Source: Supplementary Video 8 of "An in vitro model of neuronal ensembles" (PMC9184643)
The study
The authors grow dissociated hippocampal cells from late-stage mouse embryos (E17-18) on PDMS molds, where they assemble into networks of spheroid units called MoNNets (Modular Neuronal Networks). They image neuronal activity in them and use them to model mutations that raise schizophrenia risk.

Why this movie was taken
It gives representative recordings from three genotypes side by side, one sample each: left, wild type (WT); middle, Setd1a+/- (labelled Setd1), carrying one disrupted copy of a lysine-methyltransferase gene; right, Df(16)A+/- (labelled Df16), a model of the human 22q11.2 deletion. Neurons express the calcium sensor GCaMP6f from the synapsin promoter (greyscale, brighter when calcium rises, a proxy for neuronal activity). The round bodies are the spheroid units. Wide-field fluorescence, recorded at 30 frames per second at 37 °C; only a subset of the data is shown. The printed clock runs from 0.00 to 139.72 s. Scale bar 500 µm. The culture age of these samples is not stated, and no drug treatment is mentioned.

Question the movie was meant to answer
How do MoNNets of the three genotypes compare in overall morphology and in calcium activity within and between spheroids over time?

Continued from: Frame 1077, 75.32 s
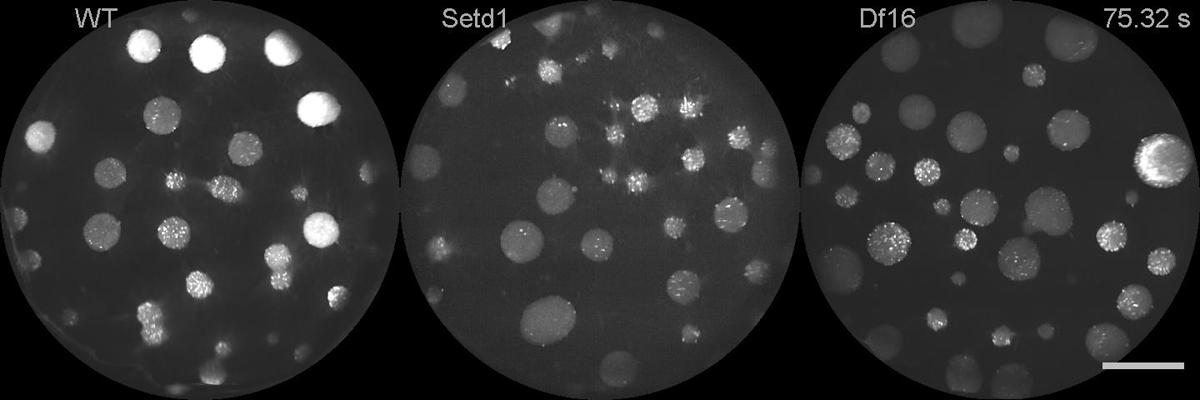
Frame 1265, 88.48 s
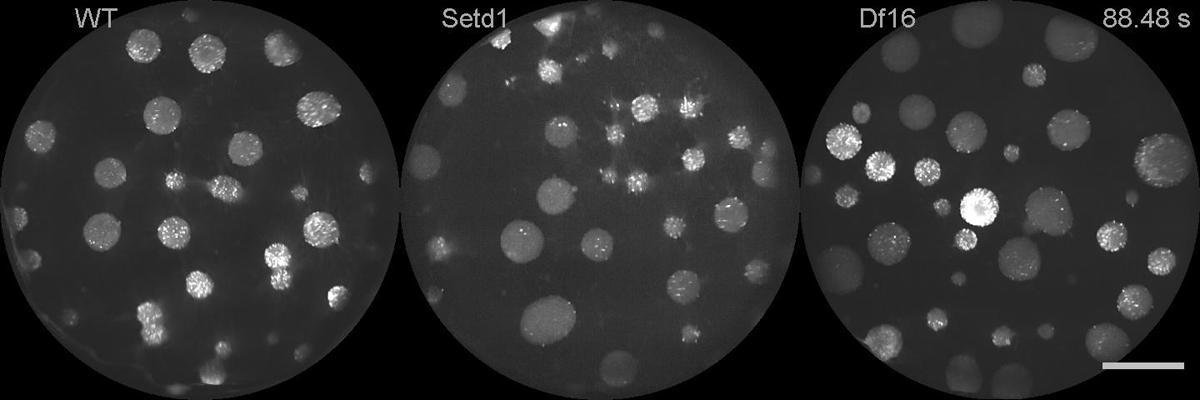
WT neurons re-fire and then recover after a second burst that stayed partial. The lower-right unit that was only modest at 75.32 s is fully lit by 77.56 s, so it was just starting. The central spheroids never rise, which rules out a delay of seconds and points to missing or subthreshold input, or slow recovery. Fine radial streaks, probably active neurites, surround the bursters at 77.56 s. The top and upper-right units then flare together at about 81.8 and 84.0 s while their glow falls, as after the first burst; the left-edge unit simply fades, first of all, and most units are near baseline by 88.48 s.

In Df16, the right-edge crescent weakens by 84.00 s and collapses by 86.24 s, about 27 s after its burst began. This late drop favours sustained firing over slow clearance. At upper left, the smaller of the two slowly activated units jumps to full brightness at about 80.6-81.2 s. A spheroid beside the lobed unit ignites at about 84.3-84.6 s, without recruiting that unit, and a lower-left one at about 87.4 s; these lags are too long for direct axonal relay.

In Setd1, a spheroid at the top edge ignites alone between 78.68 and 78.96 s and is still bright at 88.48 s. No other large Setd1 unit joins.

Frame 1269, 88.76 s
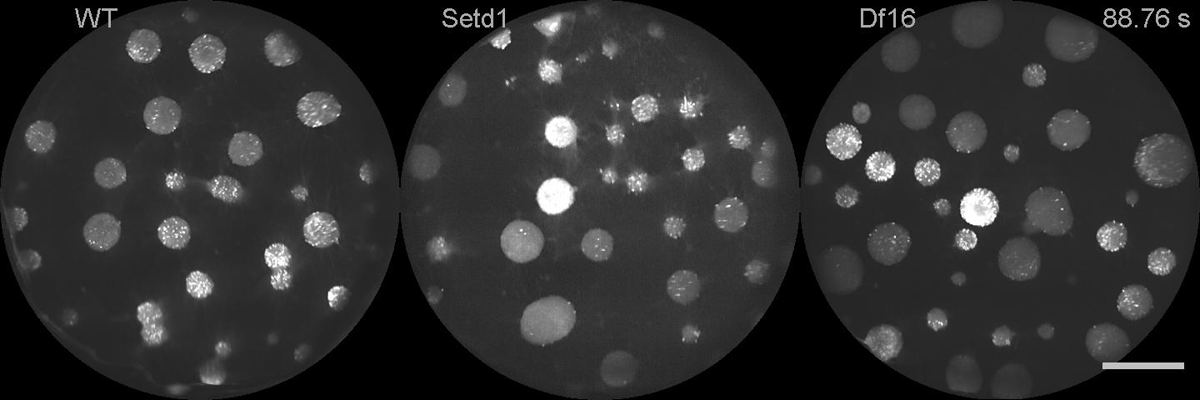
Setd1's central spheroids, quiet since about 25 s, start a new joint burst. Two adjacent units, apparently the first burster of the movie and the one just below it, go from a few bright cells or an even dim glow to lit throughout within 0.28 s. In the earlier event they fired 8 s apart, and the upper one, still active from its own burst, answered the lower one's onset only partly. Their joint ignition after a long rest strengthens the case that they are coupled and that recent firing had limited the response, although shared input remains possible. Which fired first is unresolved. Fine streaks around them are probably neurites carrying the spikes outward.

The large neighbour to their lower left and the more distant oval unit gain diffuse glow, while the smaller lower-right neighbour barely changes. Glare should fade with distance, so selective synaptic drive is likelier, either subthreshold or just starting bursts. The two ragged units nearest the burst also brighten slightly; the rest of that cluster does not.

WT is essentially unchanged, and the Df16 burster stays high. The top-edge Setd1 unit stays elevated.

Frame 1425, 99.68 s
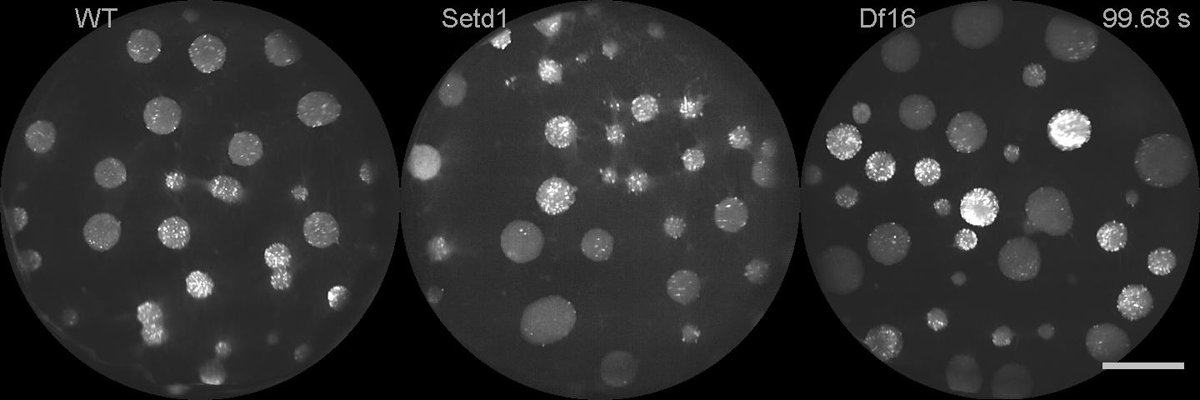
In Df16, a second spheroid joins in sustained firing while the one beside the lobed unit is still high. The upper-right unit goes from a few bright cells to lit throughout at 89.9 s, about 5 s after that burst began and roughly 700 µm away. That lag argues against direct axonal relay, so it probably ignited from its own slowly building excitation. Both remain high at 99.68 s, suggesting continued firing, while the lobed unit between them stays dim. A lower-right unit gains active cells gradually from about 96 s, and the right-edge crescent fades further.

In Setd1, the joint burst persists at a lower level. The pair turns grainy by 92.40 s, but both still hold roughly half their peak rise at 99.12 s and flicker together at about 97 and 99 s, so their neurons are probably still re-firing. The neighbours' glow had faded within about a second while the pair stayed bright, so they received a brief, subthreshold drive. A left-edge spheroid, apparently one of the earlier pair there, then ignites between 99.40 and 99.68 s. Its partner shows no comparable burst, so any coupling is not obligatory. The top-edge unit slowly dims.

WT stays quiet.

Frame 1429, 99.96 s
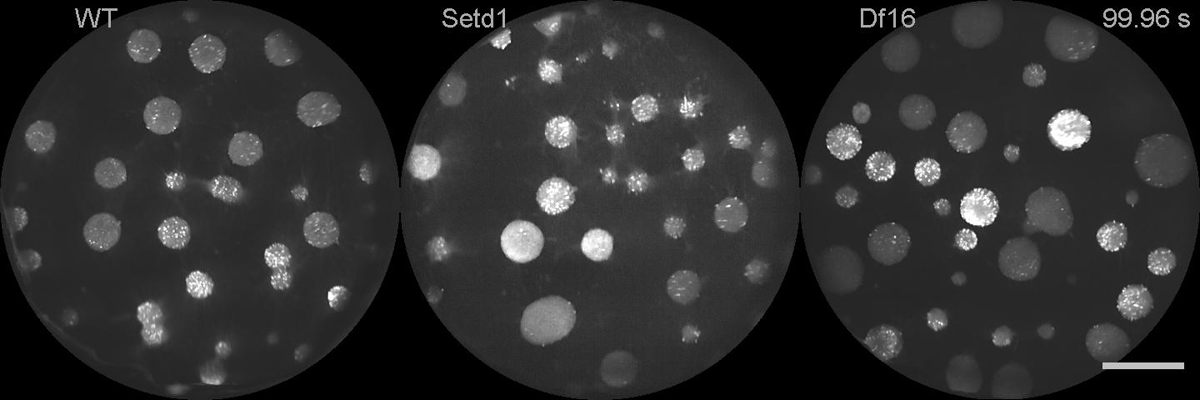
Setd1 neurons start another joint burst, now in two units that stayed out at 88.76 s. The large spheroid and its smaller right-hand neighbour go from a few bright cells to lit throughout within 0.28 s, although their centres are over 400 µm apart. This fits axonal and synaptic coupling, with the starter between them unresolved. The left-edge spheroid, about 0.8 mm from the nearer one, was lit one step earlier, at 99.68 s, and brightens further. That order, after a similar 0.28 s lead over a central volley at 22.4 s, makes it a plausible trigger, although chance or shared input remains possible.

The unit just above the new bursters, still active from its burst 11 s ago, re-brightens by about a quarter of its full range in the same step. Its neurons are therefore reached by the event but only partly able to respond, whereas the two new bursters probably had fuller vesicle pools and weaker after-hyperpolarization. The oval unit gains an even, modest glow, so its neurons are either just starting or weakly driven; glare would favour the side nearest the bursters.

WT and Df16 are essentially unchanged.

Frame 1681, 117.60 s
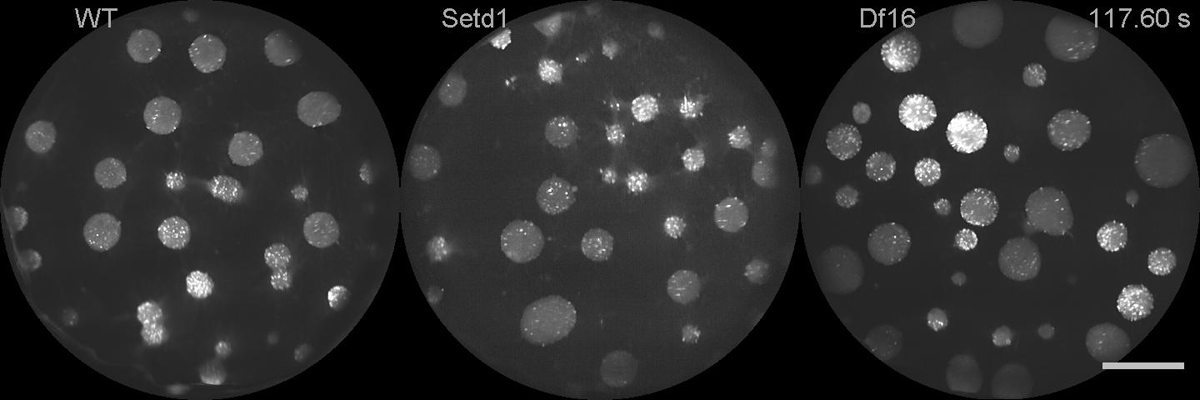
Setd1 neurons complete a burst that recruits the oval unit, and Df16 neurons start one in three adjacent spheroids. The oval's glow at 99.96 s was only a weak first response: it faded by 100.5 s, then the unit lit fully from 100.8 s, followed 0.28 s later by a dim spheroid at the bottom edge. Early input that fell short, then slow build-up, fits this 0.8 s delay. From about 108 s these units, the two beside the oval, the left-edge one and the one above flicker in lockstep across more than a millimetre, share a last flare at 115.1 s, and all drop by 117.60 s. They therefore stop as a network, not unit by unit. Just afterwards two smaller units at the right of the sample brighten, so they are excitable on a different schedule.

In Df16, the lower-right unit climbs from partial to full brightness at about 102.5 s. The top-left spheroid lights at 105.8 s, pauses, climbs again from about 107.2 s, and its two neighbours ignite together by 107.8 s. This stepwise rise fits relay with slow build-up, though shared input remains possible. All three stay high. The upper-right burster falls by 105.84 s, the central one more slowly. WT stays quiet.

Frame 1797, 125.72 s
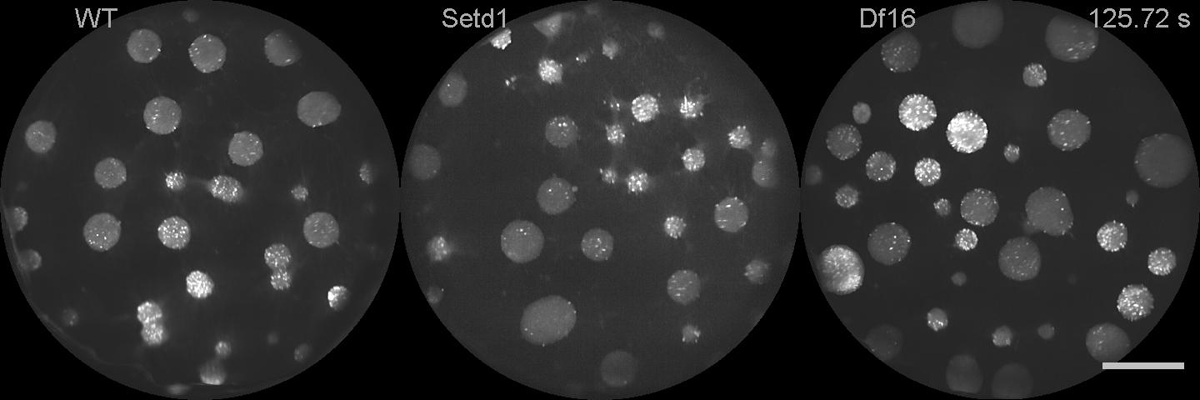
Df16 neurons are ending one burst and starting another in separate spheroids. The top-left unit, first of its trio to fire, is also first to recover, dimming from 117.60 to 122.92 s until only scattered cells remain. Its two neighbours stay high through 125.72 s, so even if it helped start their bursts, they no longer need its drive. Local recurrent firing probably sustains them, though slow calcium clearance could contribute.

Between 123.2 and 123.5 s, the very dim left-edge spheroid, apparently the one that fired at 48.4 s, lights throughout without igniting its neighbours. It turns grainier by 125.72 s. Repeated bursts about 75 s apart suggest a self-exciting circuit with slow recovery.

Setd1's large spheroids finish clearing calcium. The two smaller units that brightened near 117 s dim again over the next several seconds, so theirs was a brief activation, while the rest of the ragged cluster holds steady and may owe its brightness to high resting calcium or strong sensor expression. WT stays quiet about 50 s after its second burst, still within its previous 67 s interval.

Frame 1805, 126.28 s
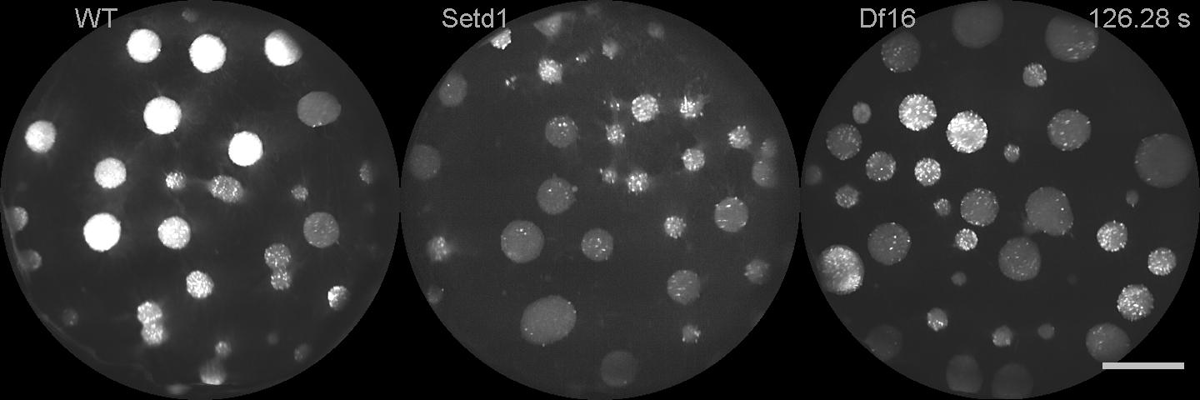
WT neurons fire a third network burst, about 51 s after the second, so the network does not keep a fixed 67 s rhythm. Between 125.72 and 126.00 s most large spheroids leave baseline. A unit right of centre is brightest at first, making it a candidate early participant, though it could simply have responded more strongly. The top units and a lower-left one about 1 mm away are partly lit by then, ahead of two other left-hand units that fill in by 126.28 s. This uneven order fits axonal relay along particular links. Fine streaks around the bursters are probably active neurites.

Membership has changed: the central and lower-left spheroids that sat out the second burst now join, so they do have effective input, while three right-hand units that fired then stay dim. Refractoriness alone would not explain this, because the top and left-edge units fired in the second burst too and yet join again. More likely the right-hand units belong to a group that is only loosely linked to the central one, with the top units connected to both. Small units and the elongated one respond more slowly and weakly. Setd1 and Df16 are essentially unchanged.

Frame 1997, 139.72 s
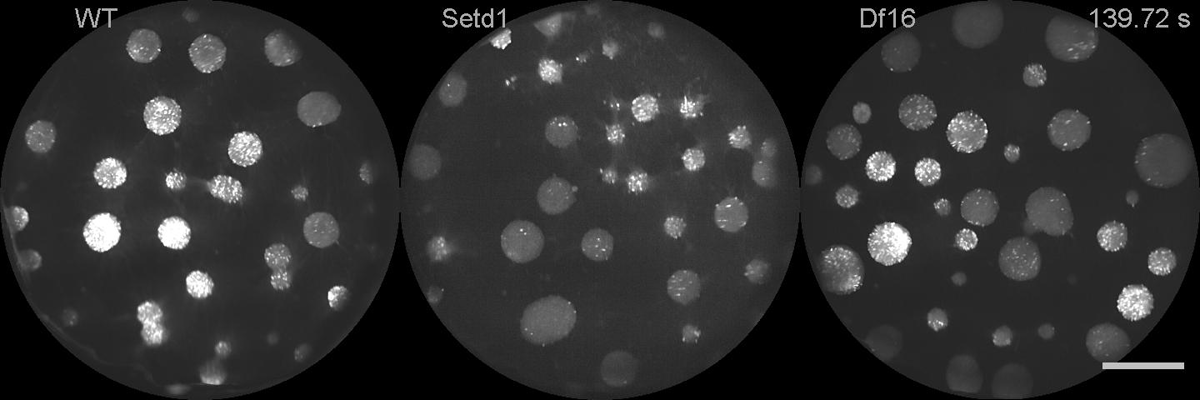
WT spheroids recover from their third network burst in much the same order as after the first. The left-edge unit fades first, and the top units are largely dim by 133.00 s, then flare together once more at about 133.6 s before settling. Such late volleys have now followed all three bursts. Two lower-left neighbours, one still filling in at 126.28 s, remain bright at 139.72 s. This repeat points to stable local differences in recurrent firing or calcium clearance. The three dim right-hand units never join, so they were not merely delayed.

In Df16, the spheroid beside the left-edge burster ignites at 132.4 s. The same pair fired in this order at 48.4 and 56.3 s, about 8 s apart then and 9 s now: slow build-up of excitation could link them, though independent circuits with similar periods could too. Farther up the left side, a smaller unit re-fires at about 130.5 s while one of the recent trio re-brightens within about 0.3 s, before that unit fades. A lower-right unit brightens again from about 136.4 s. Setd1 stays quiet.

Overall, WT fires the most widely shared bursts and both mutants smaller or staggered groups, but one sample each cannot establish a genotype effect.

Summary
Hippocampal neurons in each spheroid form a recurrently connected circuit. Once enough fire, most of the unit is recruited within about 0.3 s and GCaMP6f brightens throughout. Firing then usually continues for seconds to tens of seconds, often as repeated smaller volleys, before it stops and calcium clears. Linked spheroids share these volleys and often their end, which is stronger evidence for coupling than shared onset alone.

WT alternated long quiet periods with three network bursts: near 8 s across most large spheroids, with a central subset re-firing at 19 s; at 75 s without the central units; and at 126 s with the central units but without three on the right.

Setd1 fired in smaller, changing groups: one unit at 0.56 s, a pair at 8.68 s, the oval unit joining neighbours' volleys at 19 s, a left-edge pair at 22.4 s, local bursts near 42, 49, 79 and 89 s, and a larger group from 99.7 to 101 s. Group members flickered in lockstep and stopped together near 23, 35, 65 and 115 s.

Df16 fired single units or small clusters: a top pair at the start, lone units at 12, 48, 56 and 59 s, four units within 0.3 s at 42 s, a succession of single units from 81 to 103 s, a trio at 106-108 s, and more single units after 123 s. Most bursts lasted over 10 s. Dim spheroids proved silent, not empty.

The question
The movie answers this partly. Each culture mixes small and large spheroids; the largest are about 240 µm in WT and about 300 µm in the mutants, and Setd1 also has a cluster of small ragged units (0.00 s). All three genotypes fire whole-spheroid bursts, so strong excitation within a unit survives both mutations. Activity between units differs: WT shares bursts most widely (8.68, 75.32, 126.28 s), Setd1 fires local groups that are tightly locked inside (19.04, 64.4, 115.1 s), and Df16 mostly fires staggered units (59.36, 89.9, 107.8 s) despite one wide joint onset (42.28 s). This fits patchier coupling in Setd1, not simply weaker coupling, and looser coupling in Df16. One sample each, unknown culture age and different layouts prevent a genotype conclusion, and wiring is not resolved.

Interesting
1. Several mutant spheroids reburst at similar intervals: 75-78 s in three Df16 units and 77-91 s in six Setd1 units, although two smaller Df16 units returned after about 35-50 s. WT units differ by group: 67 then 51 s at the top, about 118 s in the centre. In the same paper's Supplementary Video 1, isolated spheroids burst singly at their own intervals of about 20-100 s, so slow recovery within a unit may set the pace and links may align it. Confidence is low, because most units show only two bursts. Hour-long recordings, and cutting the links, would test this.

2. Small units respond in a graded way. Most ragged Setd1 units gain only a little glow when a neighbour bursts, and one small Df16 unit (about 130 µm) flares weakly nine times, every 4-14 s, whereas large dim units fire almost all-or-none. Size is not the whole story, since some Setd1 units under 150 µm do burst at 49 s. Confidence is moderate for the pattern, low for the cause. Size-controlled spheroids with electrical recording would help.

3. WT spheroids seem to form two loosely linked groups. Central and lower-left units re-fired without the right-hand ones at 19 s, sat out at 75 s, and fired without them at 126 s, while top and left-edge units joined all three bursts. Confidence is moderate. Stimulating one unit in each group, or cutting the links between them, would test this.

